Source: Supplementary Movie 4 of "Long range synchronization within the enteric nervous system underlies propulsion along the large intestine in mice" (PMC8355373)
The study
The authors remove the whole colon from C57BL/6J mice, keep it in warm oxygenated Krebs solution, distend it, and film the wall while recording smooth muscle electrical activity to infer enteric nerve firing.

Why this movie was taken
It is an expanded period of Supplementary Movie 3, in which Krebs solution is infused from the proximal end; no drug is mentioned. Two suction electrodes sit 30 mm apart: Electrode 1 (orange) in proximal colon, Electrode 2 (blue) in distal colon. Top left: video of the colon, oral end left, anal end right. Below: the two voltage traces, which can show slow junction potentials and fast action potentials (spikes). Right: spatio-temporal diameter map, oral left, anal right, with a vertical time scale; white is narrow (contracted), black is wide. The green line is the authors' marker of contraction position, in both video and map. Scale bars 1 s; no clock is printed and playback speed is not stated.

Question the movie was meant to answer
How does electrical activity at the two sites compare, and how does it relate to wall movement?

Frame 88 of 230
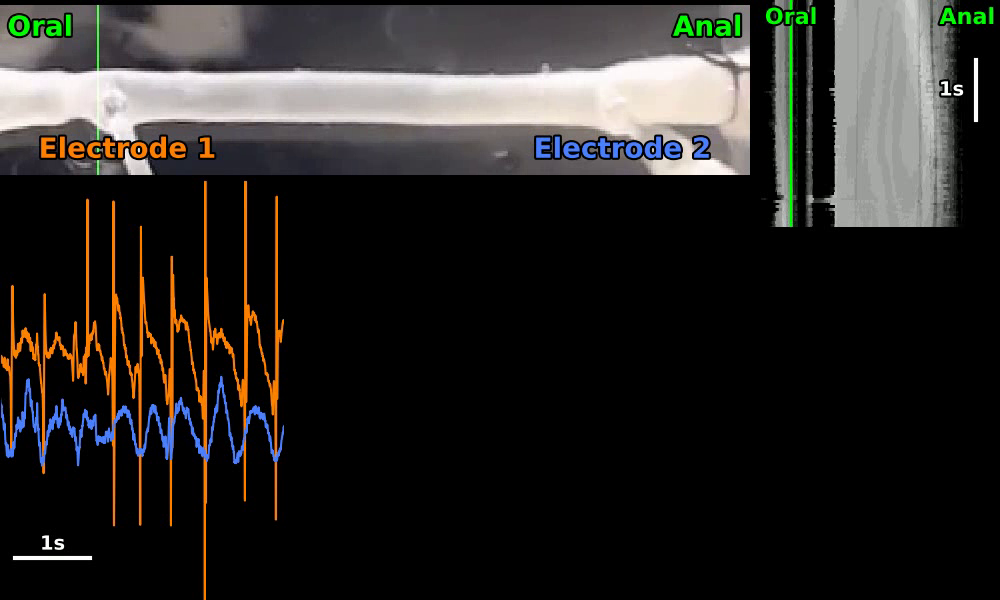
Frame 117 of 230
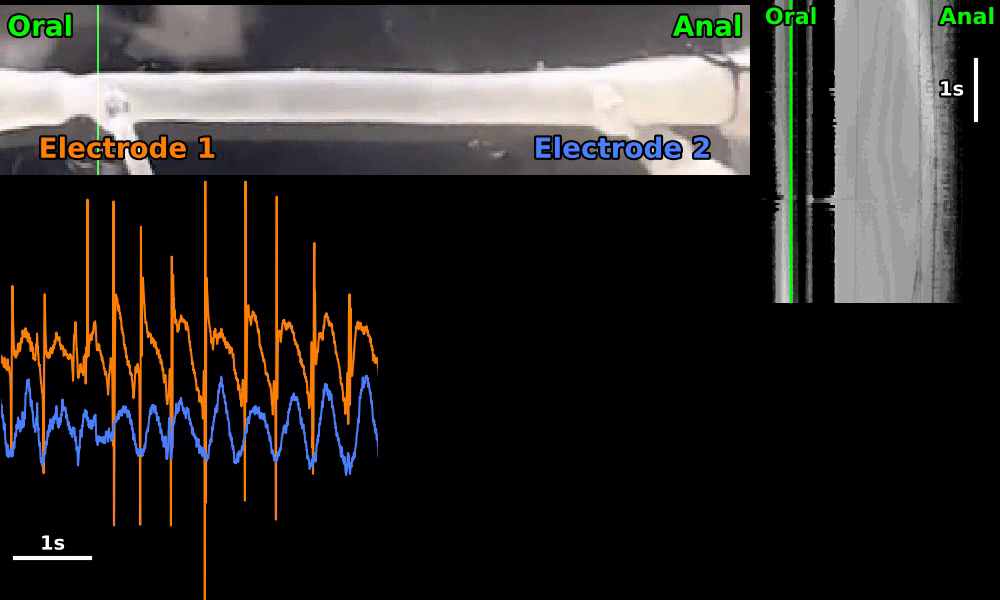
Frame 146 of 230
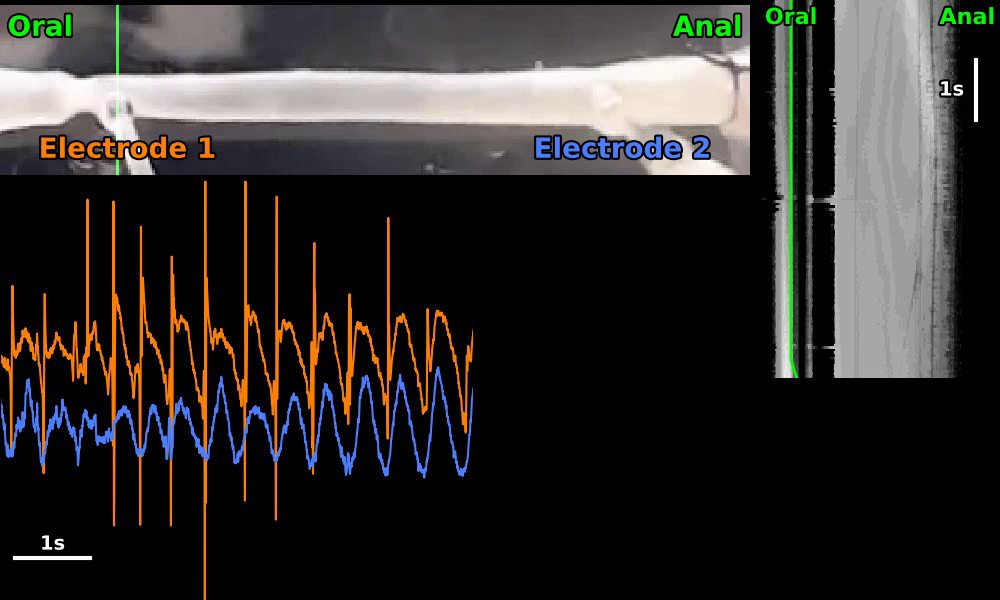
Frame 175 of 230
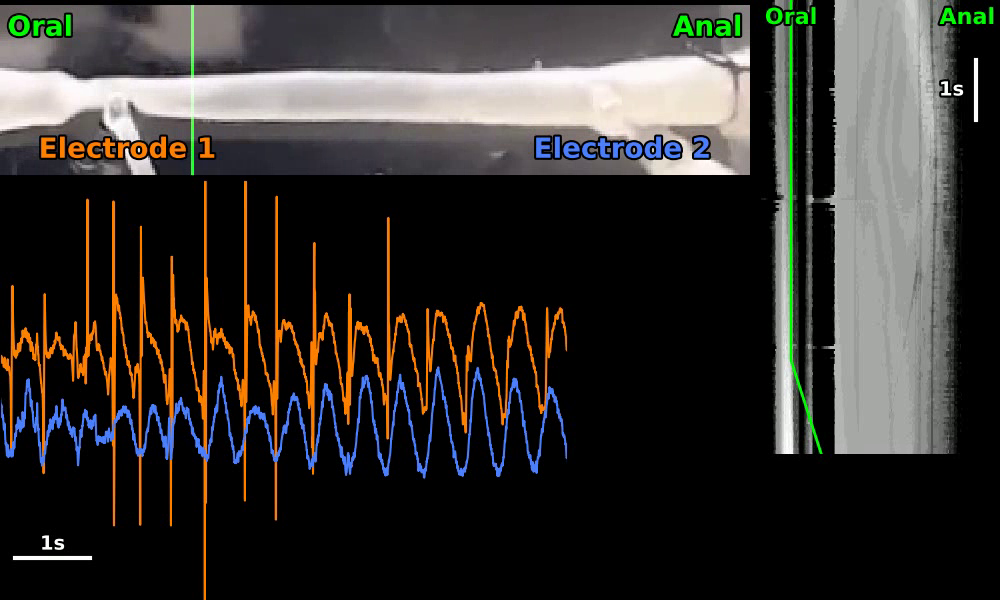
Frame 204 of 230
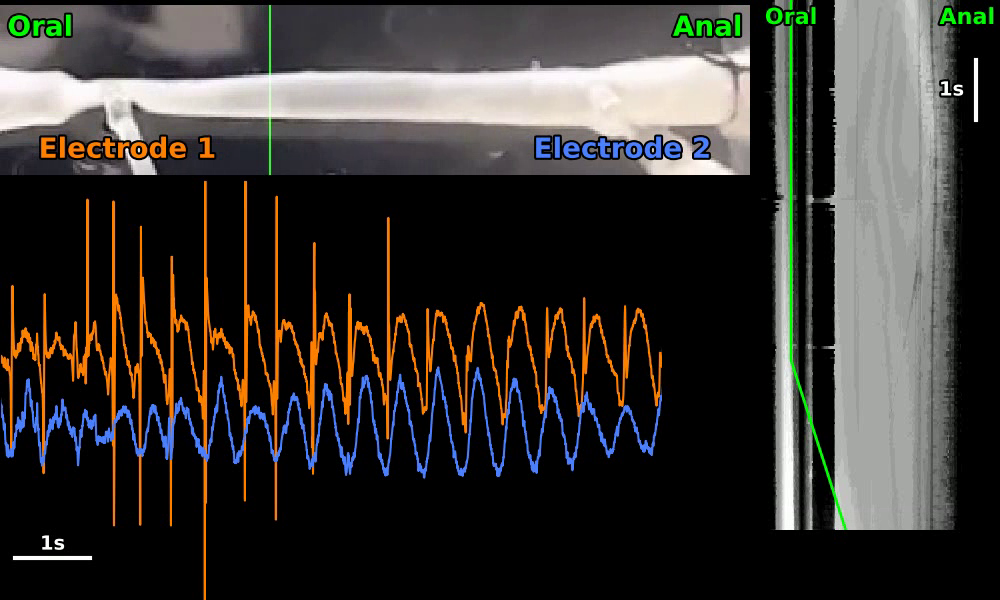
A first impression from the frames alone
Proximal spikes move from the distal trough to the distal peak. Seen: from about 3.4 to 4.9 s each proximal spike falls within a few hundredths of a second of a distal trough, at the foot of the proximal upstroke. The spikes or notches near 6.85, 7.3, 7.8 and 8.3 s sit higher on the proximal upstroke and fall close to the distal peak, almost half a cycle from the earlier alignment. The earlier notes describe a slow-wave lead of about 0.13 s, but not this change in spike timing. Established: spikes occur when net excitation passes threshold, and junction potentials can modulate that moment. Inference: the change has two parts, a distal phase lead and a longer delay from proximal trough to spike. The longer delay could mean slower or weaker excitation, longer inhibition, or spikes from different muscle cells. A fixed electrical crosstalk would not easily give this.

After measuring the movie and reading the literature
Proximal spike shift reflects known two-site phase drift
As a contraction begins in one mouse colon, upper-colon spikes slide from the low point towards the high point of the lower-colon rhythm because the two rhythms slip out of step, which the authors already plot, and not because the spikes come later in their own cycle.

The tests that would settle the cause (immobilised wall, transmitter blockade, many contractions) cannot be run on this movie. What follows concerns timing in one contraction, with one further recording as a check.

In a distended mouse colon, both ends show ~2 Hz excitatory junction potentials, and the proximal site also fires action potentials. The first reader saw these spikes move from the trough towards the peak of the distal wave, and proposed two causes: a distal phase lead and a longer delay from proximal trough to spike.

The movement is there. Five events from 3.5 to 5.4 s follow the distal trough by 25-63 ms; six from 5.9 to 8.4 s follow it by 76-203 ms. Median phase goes from 29 to 112 degrees, nearer a quarter than half a cycle. It is not clean from the start: 3 of 13 events before 5.8 s already lie in the late range.

The longer delay is not there. With spikes blanked and three levels of smoothing, all 11 events after 3.4 s lie 51-76 ms after the proximal trough, with no trend (rho between -0.08 and 0.12). Two earlier measurements disagreed with each other, one rising and one falling; both had faults. Events before 3.4 s are scattered, 25-101 ms.

What does change is the relation of the slow waves. With spikes masked, the distal wave goes from 27 degrees behind to 84 degrees ahead, enough to carry the spikes along. Movie 6 agrees: lag rises from 93-148 ms (5 spikes) to 185-296 ms (7 spikes) with foot-to-spike delay 56-74 ms, though not as a steady ramp and with contrary early spikes. Movie 7 is tentative. The single 1 mm recording shows little drift.

Movement of the wall or electrode is not excluded: the authors' marker starts at about 5.7 s, and most of the slip comes at or after that. The paper's nicardipine record, another preparation, also shifts by about 100 ms, which argues against movement as the only cause. Fixed crosstalk would not drift.

The paper already shows this. Fig. 3e plots the alignment ramping for this recording, and 3fii contrasts the two spike positions, named a shift of ~100-200 ms. Supplementary Figs 3 and 4 repeat it. Figs 1, 2, 5, 7 and 9 and Supplementary Fig. 5 were also viewed.

The only addition is small: spikes keep their place in the local cycle. Why the proximal rhythm falls behind is untested. Score low.

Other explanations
1. Longer local trough-to-spike delay: the test came out against it (median change 0-6 ms, n = 11); a change below about 15 ms cannot be excluded. About 0.05.
2. Electrode or wall movement distorting the proximal slow wave: not excluded. The marker first moves at frame 140, about 5.7 s, and most of the slip (-13 to +84 deg) is at or after that; only a small change, -27 to -13 deg, within the scatter of earlier values (-18 to -32), falls wholly before it. Against it: a phase shift of about 100 ms in nicardipine with a fixed rod (Fig. 5e), in another preparation. About 0.15 as a contribution.
3. Electrical crosstalk: distal notches coincide with some large spikes (2.16, 4.4 s), so some may exist, but fixed coupling would not produce a slow drift. About 0.03.
4. Filter or display artefact: unfiltered trough counts agree and Fig. 3fii shows it in the authors' trace. About 0.02.

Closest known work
PMC8355373 (source, opened): same recording and the same phase shift, plotted and named. Left as new: only the measured statement that the proximal spike keeps its place in its own cycle (11 of 11 events, one contraction). PMC7418536 (opened): ~2 Hz bursts synchronised across enteric neurons in mouse colonic motor complexes; same rhythm, no proximal-distal spike phase in the passages read. PMC4740389 (search result only, not opened): weakly coupled oscillator model of small intestine pacemakers; different cells and organ region.

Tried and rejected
A check spike picking mistook slow peaks for spikes and gave a lengthening delay (rho +0.63); a check's foot search had a floor of about 38 ms. Both replaced by a check. In Movie 6 the detector took slow peaks as spikes at 6.1-9.6 s; those rows were not used. My earlier statement that the drift clearly precedes the contraction marker is withdrawn. Movie 7 after about 13 s not trusted, coherence below 0.5.

